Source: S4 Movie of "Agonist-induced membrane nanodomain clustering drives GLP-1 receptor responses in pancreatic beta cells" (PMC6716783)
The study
The authors ask how the lipid environment of the plasma membrane, and palmitoylation of the receptor's C-terminal tail, relate to the behaviour of the GLP-1 receptor (GLP-1R) when it binds an agonist. They use biochemistry, FRET assays, electron microscopy and live imaging.

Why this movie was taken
It shows a mutant receptor, C438A, in which cysteine 438, previously described as the only palmitoylation site, is replaced by alanine. A companion movie shows the wild-type receptor. The cells are rat insulinoma INS-1 832/3 cells lacking their own GLP-1R and stably expressing human C438A GLP-1R with an extracellular SNAP tag. Receptors were labelled for 30 min with the fluorescent probe SNAP-Surface 549 before 100 nM exendin-4, a GLP-1R agonist, was given. Single-channel confocal time-lapse, shown white on black: bright signal is labelled receptor. According to the methods, imaging at 37 °C began immediately after stimulation and ran 10 min at 0.33 frames per second (about 3 s per frame; 200 frames). No scale is given.

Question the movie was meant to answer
How does the distribution of the labelled mutant receptor, including its plasma membrane signal, behave over time after agonist, and does it differ from wild type?

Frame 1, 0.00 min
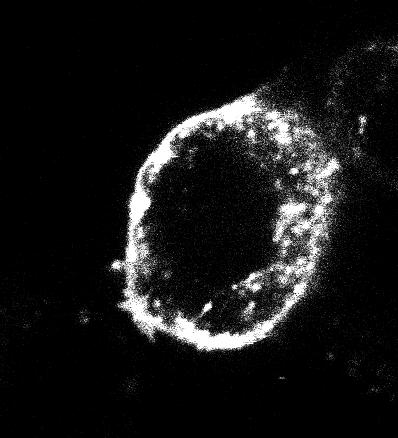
This INS-1 832/3 beta cell carries the C438A GLP-1 receptor, a Gs-coupled receptor that normally raises cAMP and strengthens glucose-stimulated insulin secretion. In other work, exendin-4 binding drives wild-type receptors to cluster in cholesterol-rich membrane domains and enter endosomes within minutes, where some signalling continues. Palmitate on the C-terminal tail could help anchor the receptor in such domains, so the mutant tests whether cysteine 438 is needed for the receptor to leave the surface.

At the start, much of the receptor is at the plasma membrane, forming a nearly continuous rim with thick patches and a few small outward protrusions. The patches could be clusters, membrane folds or ruffles; saturation there would hide modest early losses. The rim is weaker on the side facing a dimmer, probably lower-expressing neighbour.

Receptor is also already inside, as puncta and short, elongated structures crowded into the cytoplasm between that side and a large receptor-free region, probably the nucleus. Because SNAP-Surface probes do not cross membranes, these are probably endosomes holding receptors labelled at the surface, then internalised either constitutively during the 30 min labelling or just after agonist. One frame cannot separate these, so this pool is the baseline for what follows.

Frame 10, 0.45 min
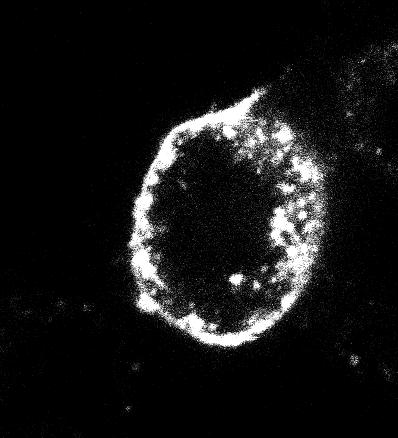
Within half a minute of imaging, the mutant receptor is being gathered into more compact structures, at the surface and inside. The rim away from the neighbour, nearly continuous at first, now looks more beaded, with bright lumps bulging inward. These could be receptor clusters, membrane folds or endosomes just beneath the membrane; no bead can be followed as it pinches off, so they suggest early uptake without proving it.

Inside, the short, elongated structures have largely given way to rounder, brighter puncta, crowded beside the probable nucleus. Below it, a small group of puncta persists from frame to frame and ends as one compact spot, as if endosomes had docked or fused, though they may simply overlap. Such jostling probably reflects motor-driven transport.

Much receptor remains at the surface. Because folds would look like clusters, whether clustering survives without cysteine 438 is open, and net internalisation is unproven. The cell profile is already about 8% smaller and the receptor-free region about 15% smaller, while the neighbour's outline has faded, so the optical section has probably shifted.

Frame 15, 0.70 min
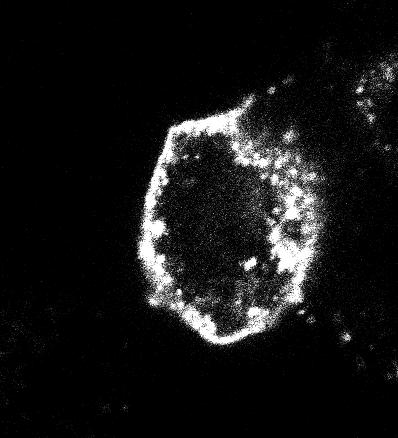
The mutant receptor is still split between a bright surface rim and a crowded internal pool, with no clear net loss from the membrane. The compact spot below the probable nucleus, likely an endosome or tight endosome group, shifts sideways toward the crowded puncta within the first six seconds, then moves steadily up along the nuclear edge and briefly looks elongated. By 0.70 min the far flank has moved the same way by about two thirds of the spot's sideways shift, so much of that is the cell profile moving. The travel along the nuclear edge, while the lower rim barely moves, is better evidence for transport, probably on microtubules, though the tracks are unlabelled.

From about 0.6 min the cell's outline turns angular and keeps narrowing, and its lower rim becomes lumpier, with a small new point near the lower flank. Contraction or ruffling could do this. But puncta in the distant upper neighbour sharpen at the same time, and faint haze enters the receptor-free region, so a change in focal plane probably contributes. The lumpier rim is therefore weak evidence for new uptake.

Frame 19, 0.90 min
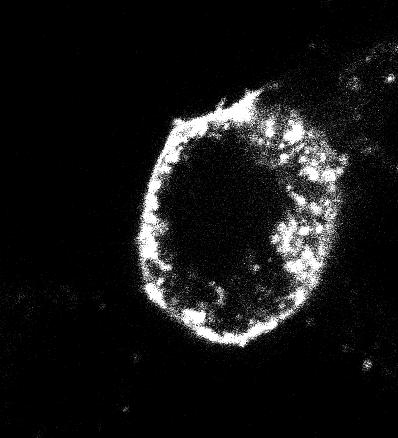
The mutant receptor keeps reorganising inside the cell while the plasma membrane stays heavily labelled, so there is still no clear net loss from the surface. Beside the probable nucleus, thick clumps of receptor line up into a curved arc at 0.80 min, become a shorter hook by 0.85 min, and end as a cluster of separate puncta. Endosomes tethering, tubulating and separating would look like this, but so would neighbouring vesicles passing through the optical section.

The compact spot did not visibly join that crowd: it shrinks within one frame, nearly vanishes, and leaves only small, faint puncta, so it probably dispersed or left focus. The lower-flank point vanishes in that first step, as the cell profile widens by about a tenth and the haze clears from the receptor-free region. That quick reversal favours a focal shift over the contraction I considered earlier, although the angular upper corner softens only briefly and is sharp again by 0.85 min.

Beads still line the inner rim, and a small loop appears beneath the lower flank by 0.90 min. It could be a forming endosome or a membrane fold; no scission is visible.

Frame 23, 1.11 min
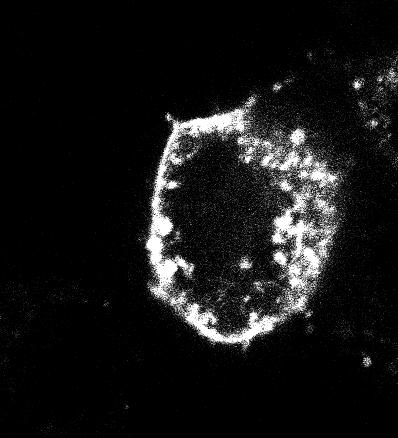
The mutant receptor now separates more clearly into a thin surface layer and discrete bodies just beneath it, the best hint so far of uptake without cysteine 438. Along the upper part of the flank away from the neighbour, the thick, beaded rim narrows mostly between 0.95 and 1.06 min, leaving a smoother line with small puncta inside it. Lower on that flank, receptor gathers into large, round bodies, probably endosomes or endosome clusters, though still touching the membrane. No scission is visible.

Beside the probable nucleus, a comb-like clump at 1.01 min resolves into separate round puncta, which fits endosomes rounding up and separating.

The angular corner sharpens further, while crisper puncta in the upper neighbour and slight nuclear haze return, so a changed optical section could account for some of the thinning. A compact spot reappears below the nucleus, condensing from a faint streak; if it is the earlier one, leaving focus explains its disappearance better than dispersal. Much receptor remains at the surface.

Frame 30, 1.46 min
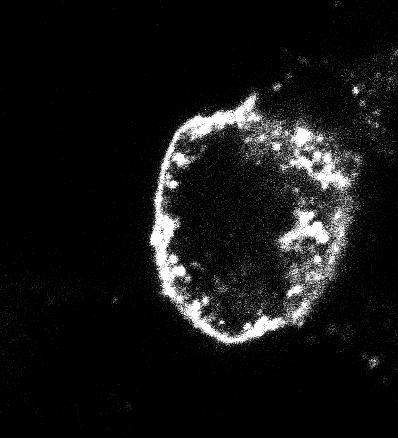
The mutant receptor's internal pool is consolidating: endosomes beside the probable nucleus gather into one large compartment or tight cluster. Separate puncta draw together by 1.16 min, form a compact mass by 1.21 to 1.31 min, then extend into a branched structure that persists to 1.46 min. Lasting about 20 seconds, this is more convincing than the earlier transient arc. Tethering, fusion and tubulation of endosomes would explain it, probably with motor-driven transport, though overlap remains possible.

Along the opposite flank, the upper membrane stays thin even after the angular corner rounds off, modestly strengthening the case for real redistribution. Two puncta just inside it persist, becoming rounder and more distinct, as endosomes leaving the surface might; no scission is visible. Lower down, the large bodies shrink or flatten mainly in the last step, when the cell profile also widens and neighbouring puncta dim, so a focal shift probably contributes. The surface remains strongly labelled, so net loss is still unproven.

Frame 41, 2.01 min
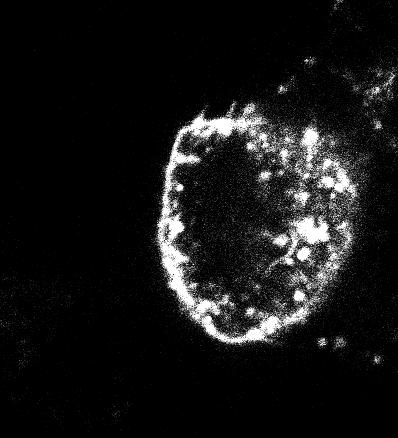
The mutant receptor's internal pool is now organised around a lasting hub beside the probable nucleus. The branched compartment contracts by 1.56 min, loosens into clustered puncta at 1.71 min, then becomes a large, bright body with smaller round endosomes around it by 1.91 min. At 2.01 min a thin, curved tubule runs from this group toward the cell's lower interior. Persisting for over half a minute while changing shape fits endosomes repeatedly docking, fusing and tubulating; such tubules sort cargo in other cells.

Along the opposite flank, the upper of the two persistent puncta stretches into a short bar reaching inward from the membrane from 1.81 min. It could be a tubular endosome, an invagination or a fold. Lower down, receptor outlines a small ring at 1.66 to 1.71 min, perhaps a swollen endosome or folded membrane, then fills in.

Since the start, the rim's share of the cell's signal has slipped by only about an eighth; in the companion wild-type field it has nearly halved by this time. Even the small loss here is uncertain, because the receptor-free region has shrunk by a third or more, as if the section were leaving the middle of the nucleus.

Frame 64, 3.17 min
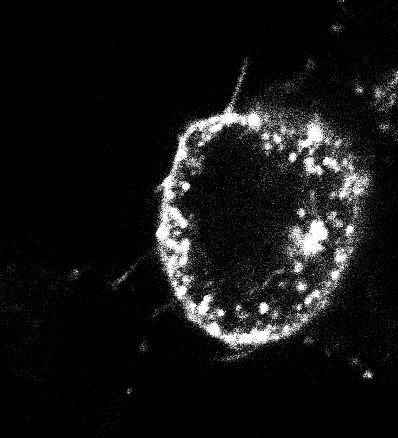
The mutant receptor appears to leave the hub in an elongated carrier. At 2.06 min the curved tubule is replaced by a bright, detached rod near where its tip lay; a faint streak then a short rod follow at 2.11 and 2.16 min, each farther from the hub and nearer the far flank, and nothing is left by 2.21 min. A tubular endosome pinching off and riding a microtubule would do this, although the break falls between frames. The faint thread in the lower interior from 2.96 min may be another.

The hub loosens and regroups, ending as a compact body with fainter material beside it. Along the flank away from the neighbour, the short bar goes and rounded puncta line the inner rim, several deep on its lower half by 3.17 min. Endosomes gathering after uptake could explain this, but the receptor-free region shrinks until about 2.4 min and then regrows by a quarter or more, so a moving section may bring other puncta into view.

The surface still holds receptor, which outlines thin protrusions, probably actin-based filopodia. One reaches toward the upper neighbour from about 2.3 min; after shortening, it or another stands upright at 3.17 min. Nothing ties them to agonist.

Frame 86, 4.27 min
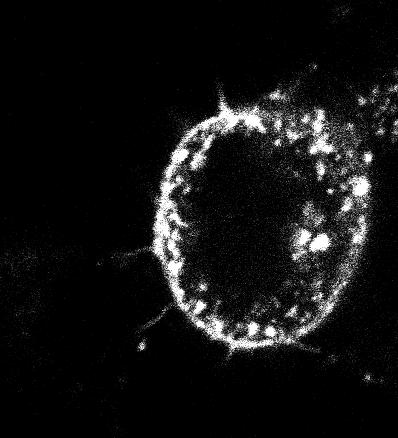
The mutant receptor now shows as a thin surface layer with endosome-like bodies beneath it, but little of this change can be credited to uptake. Along the flank away from the neighbour, a dark gap opens from about 3.72 min between the membrane line and a row of puncta, most clearly on its upper half by 4.27 min. The lower rim facing the neighbour loses most of its beads and becomes a smooth band; its endosomes may have moved inward or left focus. Meanwhile the receptor-free region grows by about a third and the cell profile by about a tenth, as if the section were nearing the cell's middle, where membrane is cut edge-on and looks thinner. The rim's share of the signal rises slightly rather than falling.

Higher on the neighbour side, receptor gathers into one large body at the cell edge. The hub broadens, becomes a ring-like clump at 3.72 min, then breaks into puncta that regroup as two bright bodies beside a fainter one. This fits a dynamic endosome cluster better than one fused compartment.

Two filopodia-like protrusions persist on the far flank while the upright one disappears and another forms.

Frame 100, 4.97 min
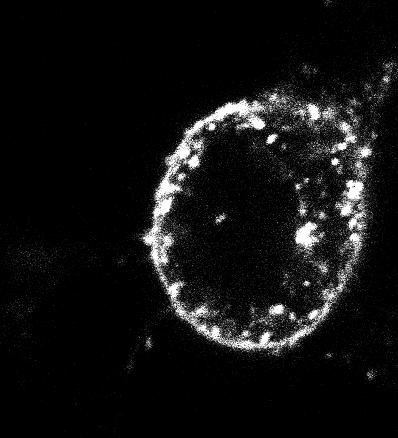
The mutant receptor's internal pool condenses again: endosomes beside the probable nucleus gather into a broad cluster by 4.52 min, then tighten into one dominant body from 4.72 min. By 4.97 min a string of small puncta runs up from it along the nuclear edge. Gathering followed by scattering fits endosomes that repeatedly dock, and perhaps fuse, as motors move them, but some may simply leave the section.

Receptor puncta also form a clearer row inside the edge facing the neighbour, while the crowd in the upper cytoplasm thins. On the opposite flank the inner row becomes sparser and its gap from the membrane less distinct, as expected if that gap depended on where the section lay. The receptor-free region is still growing, and the interior dims while the rim holds its brightness, the opposite of net uptake.

A small punctum appears within the receptor-free region at 4.62 min and barely moves. It is probably an endosome above, below or in a fold of the nucleus, rather than nuclear receptor. The far-flank filopodia fade by 4.97 min, through retraction or loss of focus. The membrane remains continuously labelled, though thin along the lower rim.

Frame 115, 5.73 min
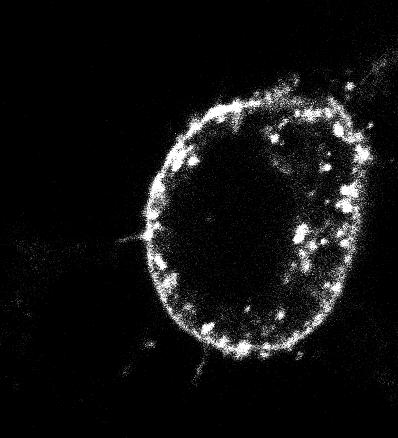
The mutant receptor's endosome hub now comes apart rather than maturing into one compartment. Beside the probable nucleus, the compact body loosens into a lobed clump by 5.33 min, stretches along the nuclear edge from 5.48 min, and ends as a smaller body with a string of puncta trailing below it. The string that earlier rose above the hub has gone. This looks like tethered endosomes being pulled apart by motors, or perhaps fission of a shared compartment, although one optical section cannot distinguish them. In the upper cytoplasm, receptor outlines a thin arc at 5.73 min, possibly an endosomal tubule.

The punctum over the receptor-free region dims steadily in place, as expected of an endosome leaving focus or a bleaching one.

Receptor remains continuous at the surface, with bodies still lining its inner face, so uptake may continue but net loss is still unproven. A filopodium-like protrusion on the far flank lengthens again from 5.13 min, and another appears on the lower edge by 5.73 min.

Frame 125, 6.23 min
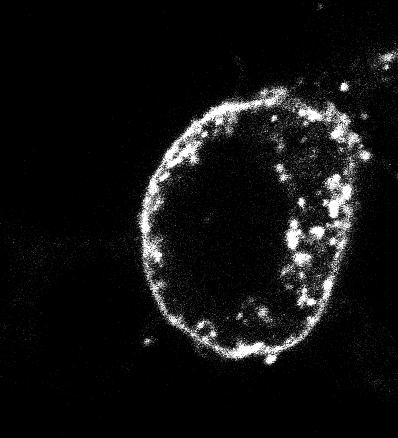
The mutant receptor's endosome hub rebuilds beside the probable nucleus, so its loosening at 5.73 min was one turn of a cycle rather than its end. The main body lengthens along the nuclear edge by 6.08 to 6.13 min, while the material below it blurs, then resolves into separate bright puncta by 6.23 min. Above it, a faint receptor-bearing thread follows the nuclear edge from 5.83 min, becomes beaded around 6.08 to 6.13 min, and leaves a row of puncta leading to the hub. An endosomal tubule breaking up would look like this, as would endosomes travelling in file along a microtubule.

On the far flank, the lower inner beads thin out, leaving a smoother membrane line. Uptake could contribute, but the angular outline and sharper upper neighbour return too, suggesting a focal shift. The punctum over the nucleus fades and reappears in place, favouring focus over the bleaching I suggested.

Filopodia-like protrusions come and go within seconds. The surface remains labelled, so net loss is still unproven.

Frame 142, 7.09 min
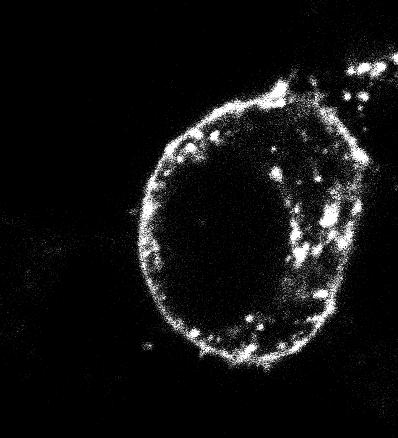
The mutant receptor's hub briefly joins the endosomes just inside the edge facing the neighbour. At 6.43 to 6.53 min a curved, beaded chain of receptor spans the cytoplasm between them, then breaks by 6.58 min. Endosomes in file along a microtubule would look like this, as would a tubule between the two groups. The column on the neighbour side then coarsens from about 6.78 min, and by 7.09 min one large, elongated body lies clear of the membrane, as docking or fusion would produce.

Higher on the nuclear edge, two puncta stay together from about 6.5 min, swing relative to each other, and end as one compact spot, perhaps docking or fusion. The hub itself stretches into a string, while the puncta below it disperse.

On the upper shoulder, clumped receptor gives way between 6.63 and 6.93 min to a smooth, straight membrane ending at a bright point that was already there. Endosomes may have moved inward, but puncta in the upper neighbour brighten greatly at the same time, so focus probably contributes. Beside it, surface receptor outlines a growing triangular peak, probably an actin-driven ruffle. The surface remains strongly labelled.

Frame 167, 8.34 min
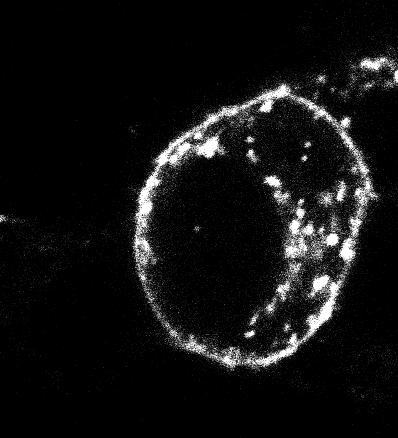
The mutant receptor's hub passes through a ring before it spreads along the nuclear edge. A thick, U-shaped band of receptor at 7.59 min closes into a ring of bright bodies by 7.64 min; a smaller ring remains at 7.89 min, then the hub breaks into separate puncta amid haze. Endosomes docked around an unlabelled structure would look like this, as would a folded or swollen compartment. At 8.14 min a straight, receptor-bearing strand crosses from the edge facing the neighbour toward the lower interior, and by 8.34 min puncta trail from the hub around the lower nucleus. A tubule breaking up or endosomes in file on a microtubule could explain this.

Just inside the upper far flank, separate puncta draw together from about 7.74 min and form one large body clear of the membrane by 8.34 min, as docking or fusion would produce.

The compact spot I read as possible fusion nearly vanishes at 7.29 min; two puncta then appear nearby and merge into a rod that shortens, so docking or focus is safer. The elongated body near the neighbour was also transient.

The triangular peak flattens as the upper membrane becomes a thin, continuous line and the upper cytoplasm largely clears. Focus may contribute, and the rim keeps its share of the signal.

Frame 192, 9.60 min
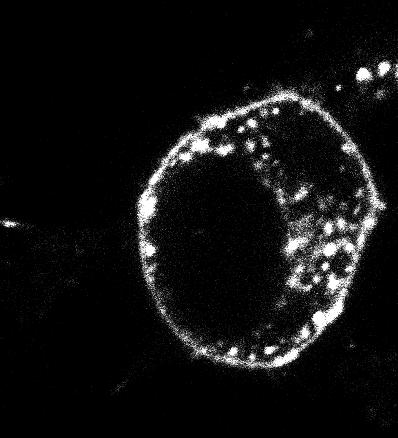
The mutant receptor's internal pool is now mostly discrete, rounded endosomes, while a thin but continuous surface layer remains. Between the nucleus and the neighbour-facing edge, one large, round body persists throughout as smaller puncta shuffle around it, so some compartments are stable despite the changing hub. By 9.60 min puncta ring a small receptor-free space beside it, perhaps an unlabelled vacuole or just a chance arrangement.

Along the upper nuclear edge, puncta give way to a bent strand at 8.94 min, which fades and fragments by 9.60 min. Tubulation fits, as do endosomes lining up there.

The large body near the upper far flank spreads by 8.54 min and later separates into puncta, making a transient cluster likelier than the fusion I suggested. The trail around the lower nucleus also disappears; puncta line the lower rim instead, though no route connects them.

The endosomes are busy, but neither pool gains at the other's expense: the rim holds about 36% of the cell's signal at both ends of this interval, and the interior stays equally bright. Uptake may continue if recycling balances it, or little receptor may now be entering.

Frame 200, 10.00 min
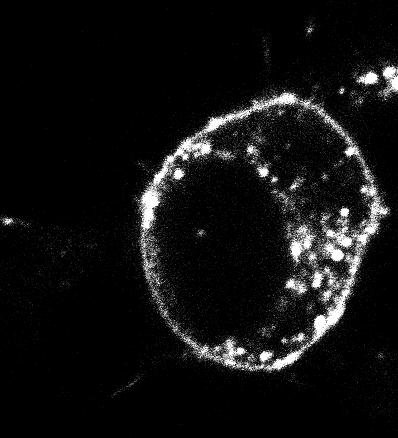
The mutant receptor is still moving through a busy endosomal network at the end of recording, yet the surface remains continuously labelled. Along the upper nuclear edge, a short receptor-bearing bar thins until, at 9.95 min, a fine thread links the clustered endosomes of the far flank to a bright punctum that had held its place since 9.65 min. By 10.00 min the thread has faded and the punctum has dimmed. A brief endosomal tubule would explain this, though a bar tilting out of the section could too.

The puncta around the small receptor-free space rearrange by 9.85 min, so chance arrangement is likelier than a vacuole. The large round body beside it persists. On the upper far flank, one punctum moves down along the nucleus and stays distinct, as an endosome clear of the membrane would.

C438A receptor clearly can occupy endosome-like bodies, but many were filled at the start, and the rim holds at least as large a share of the signal now as then. In the companion wild-type movie the rim has faded to a trace by this time, so the mutant appears to be kept at, or returned to, the surface far more.

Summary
Exendin-4 binding normally drives GLP-1R from the plasma membrane into endosomes, from which receptors may signal, recycle or be degraded (PMC8143046). Here the C438A receptor starts in a thick, patchy surface rim, with an existing internal pool beside the probable nucleus (0.00 min), and ten minutes later a continuous rim is still there. The internal pool is busy throughout: from 1.2 min endosomes gather into a hub that repeatedly condenses, loosens and regroups (1.46, 4.97, 6.23 min). A tubule extends from it at 2.01 min, and a rod then travels away (2.06 to 2.16 min). A beaded chain briefly joins it to the neighbour-facing endosomes (6.48 min), and it becomes a ring (7.64 min). Motors and docking probably drive this; fusion and scission were not resolved. The optical section also moves: the receptor-free region loses a third or more by about 2.4 min, then more than doubles by 7 min, which can thin and sharpen the rim without uptake.

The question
The mutant receptor largely stays at the surface. A thin outer band holds about 27% of the cell's signal at the start, 24% at 2 min and 35% from 6 min to the end. The rim's mean brightness changes by about 5% between start and end, while the interior dims by about 44%. The small inward shift in the first two minutes may be some uptake, or the moving section. In the companion wild-type movie the same band falls from 20% to 11% by 2 min and 7% by 10 min, its interior brightens about fourfold, and the rim fades to a trace as puncta fill the cells. So C438A differs clearly from wild type in these two fields: its net internalisation is much weaker or slower. Endosome-like bodies show that it can be internal, but not when it entered. Limits: one mutant cell and two wild-type cells; the mutant is brighter, with about a fifth of its rim saturated at first, which hides early loss; focus moved and dye may have bleached; and there is no vehicle control. Poorer uptake, faster recycling, or uptake overwhelmed by high expression could each explain it.

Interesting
1. The endosome hub keeps rebuilding beside the nucleus and seems to send out a tubular carrier (2.01 to 2.16 min). It could be a microtubule-organised sorting or recycling station, perhaps returning mutant receptor to the surface. Its recurrence is clear; its identity is a guess. Rab4, Rab5 and Rab11 markers, with nocodazole, would test this.

2. The neighbour-facing upper membrane, indistinct at 0.00 min, is a sharp, labelled line at 10.00 min, while nearby cytoplasm has largely cleared. The growing nuclear profile and brightening upper neighbour make a moving section the likeliest cause; recycling or lateral spread to this side is possible but weakly supported. Volumetric imaging with a surface-cleavable label would distinguish these.

3. A punctum within the probable nuclear region appears at 4.62 min and keeps nearly the same place in the cell to 10.00 min, fading almost out (5.68, 8.40 min) and returning. It is probably one endosome held in a nuclear-envelope fold, or above or below the nucleus, moving in and out of focus, rather than nuclear receptor. Nuclear-envelope labelling with z-stacks would locate it.

